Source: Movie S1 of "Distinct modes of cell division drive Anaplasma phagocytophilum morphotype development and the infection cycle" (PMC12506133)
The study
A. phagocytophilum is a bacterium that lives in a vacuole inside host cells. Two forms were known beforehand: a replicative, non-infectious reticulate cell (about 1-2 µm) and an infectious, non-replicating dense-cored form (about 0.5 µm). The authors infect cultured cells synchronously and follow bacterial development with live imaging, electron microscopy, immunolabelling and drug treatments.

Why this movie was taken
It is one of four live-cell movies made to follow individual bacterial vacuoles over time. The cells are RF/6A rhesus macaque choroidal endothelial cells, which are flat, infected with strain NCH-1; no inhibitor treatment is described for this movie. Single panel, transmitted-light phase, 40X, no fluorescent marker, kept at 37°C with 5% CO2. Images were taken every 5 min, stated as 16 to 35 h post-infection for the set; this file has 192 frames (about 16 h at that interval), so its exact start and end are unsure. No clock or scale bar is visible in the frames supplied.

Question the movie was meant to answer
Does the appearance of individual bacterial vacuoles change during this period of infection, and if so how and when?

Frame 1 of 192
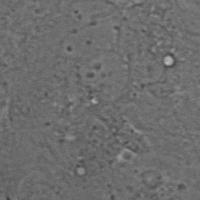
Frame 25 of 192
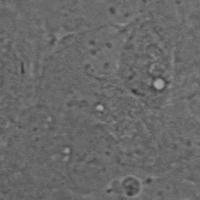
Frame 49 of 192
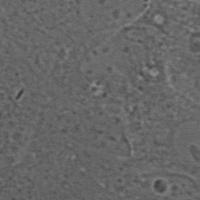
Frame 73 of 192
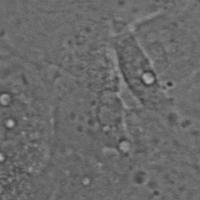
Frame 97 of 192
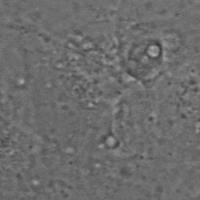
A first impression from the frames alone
One vacuole may pass through ordered stages: many granules, fewer granules in a paler lumen, smooth, then an empty-looking outline. Seen: the body holds many separate dark granules spread through it at frame 39. At frame 50, in a similarly sharp view, it has fewer and less even granules, a paler lumen and a strong rim. The granules and outline cannot be found around frame 55, a smooth pale body of similar size is there at frame 61, and a thin angular outline at frame 71. The host shows no lysis. Inference: loss of granules may begin before the abrupt clearing, so one vacuole could be changing its contents. Reticulate cells converting to dense-cored forms too small to resolve, emptying with resealing, or bacterial digestion would all fit. It bears directly on the study question, but the smooth body is not proved to be the same vacuole.

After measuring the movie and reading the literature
Granular bacterial vacuole clears abruptly, not in stages
One bacteria-filled vacuole keeps its grainy contents for about 100 minutes and then loses them within minutes, probably by releasing the bacteria; no gradual loss beforehand could be shown, and the smooth body seen afterwards cannot be proved to be the same vacuole.

Anaplasma phagocytophilum ends its growth inside a host vacuole by turning into small dense-cored cells and leaving. The first reader proposed that one vacuole in Movie S1 loses its granules in steps: many at frame 39, fewer at 50, smooth at 61, an empty outline at 71.

What is missing comes first. The movie has no marker for bacteria or vacuole membrane, so release cannot be proved; the one available test, a burst of freed dots, was negative in S1, though in poor focus.

The granular vacuole is real and can be followed from frame 34 to 54. Two focal planes alternate, so I compared within a plane. No decline could be demonstrated: two counted granules at 39 and 50, three at each of 52, 53 and 54; no trend is significant, although the low-plane count leans downward (rho -0.52, p 0.12). Frames 52-54 show a body filled with granules. The count is insensitive: the paper finds 4-29 bacteria per control vacuole at 26 h (Fig 7D). A modest slow loss is not excluded.

The clearing is fast. Low-plane texture falls from 9-18 at frames 44-51 to about 6 at 55-58, and sharp frames 59-67 contain no granular body within 25 pixels. Of five granular vacuoles followed across the four movies, two clear abruptly (S1, and S4 at 183-184) and three stay granular to the end of viewing. Movie S3 contains a release the authors circle, with dots for one frame, but from a dark, smoother vacuole whose site fades over about five frames. Release from the S1 vacuole is therefore an inference, about 70%.

The smooth body is less secure. Frames 55-60 hold an irregular patch, a flattened bright object and a frame with nothing clear, and a second faint ring lies beside it at 65-68. S3 shows a pale body briefly after release; S4 shows none. It could be an emptied remnant or another vacuole.

The source paper uses this very vacuole in Fig 3A, only to 19 h 10, and labels the granular state as dense-cored cells from 18 h 30. It also reports exocytosis from 18 h and emptied vacuoles. The nearest earlier paper, PMC9765717, shows emptied vacuoles in fixed cells. What remains new is small: the unreported later fate of one vacuole. A live emptied vacuole persisting for 50 minutes would need membrane and bacterial markers to show.

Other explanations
1. The body moves out of both focal planes or away. About 17%. For: loss coincides with a plane change at 54-55. Against: it was visible in both planes before, and sharp frames 59-67 have no granular body within 25 px. The search further afield is uninformative because the neighbouring bright sphere dominates the score.
2. Slow granule loss before clearing (conversion or digestion). About 8%. For: low-plane granule trend -0.52, p 0.12; texture dips from 50 to 54. Against: sharp-plane trends are non-significantly upward and granules are plain at 52-54. On the authors' labels conversion came earlier, by 18 h 30. Limit: insensitive count.
3. Apparent decline from 39 to 50 due to moving contents and focus. About 85% for that sub-claim: the pattern changes every frame and one large dark spot dominates at 44-48.
4. Smooth body: remnant of the same vacuole about 45%; a different vacuole, reticulate-cell vacuole or macropinosome about 55%. For the remnant: within about 10 px, brief pale body in S3. Against: gap at 55-60, shape changes, a second ring at 65-68, none in S4.
Caution: granular texture alone does not identify dense-cored cells; Fig 7C shows granular phase images also in a 16 h vacuole.

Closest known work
Nearest: PMC9765717 (mBio 2022; opened), same bacterium and cell type: by 26-28 h the largest Rab27a-positive vacuoles are mostly devoid of bacteria, and one is caught partly empty while releasing. Same: emptied vacuole remains. Differs: fixed cells, no vacuole followed over time. Left as new: only the live follow-up of one S1 vacuole past 19 h 10.
PMC12506133 (source; opened): same vacuole, conversion, exocytosis and emptied vacuoles; silent on its later fate.
PMC13293403 (PLoS Pathog 2026; passages read): release where vacuoles abut the plasma membrane with local actin loss, without host death; HL-60 cells with actin drugs.
PMC3004962 (opened): Ehrlichia exit by filopodia or membrane rupture; different organism, fixed imaging.

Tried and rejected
Automatic tracking for granule counts: centres wandered and the wrong frames scored as granular, so repeated with centres set by eye and an off-vacuole null of 300 discs (null 0.5-1.5 granules).
Pooling both focal planes: rejected, contrast alternates with plane.
Released-dot test: positive control worked in S3 frame 77; negative in S1.
Search for the body moving away: none within 25 px in sharp frames 59-67; field-wide search uninformative because the bright sphere wins. The same score at a guessed site in S2 missed the vacuole (1.0-2.6), so S2 was judged by eye.
Site texture in S3: does not drop at release, contrary to a simple one-step reading.
Smooth remnant in S4: none.
Drift: shifts about 2.4 px at most, no repeated frames in 25-80.
Chlamydia extrusion search: not a close match, not opened.

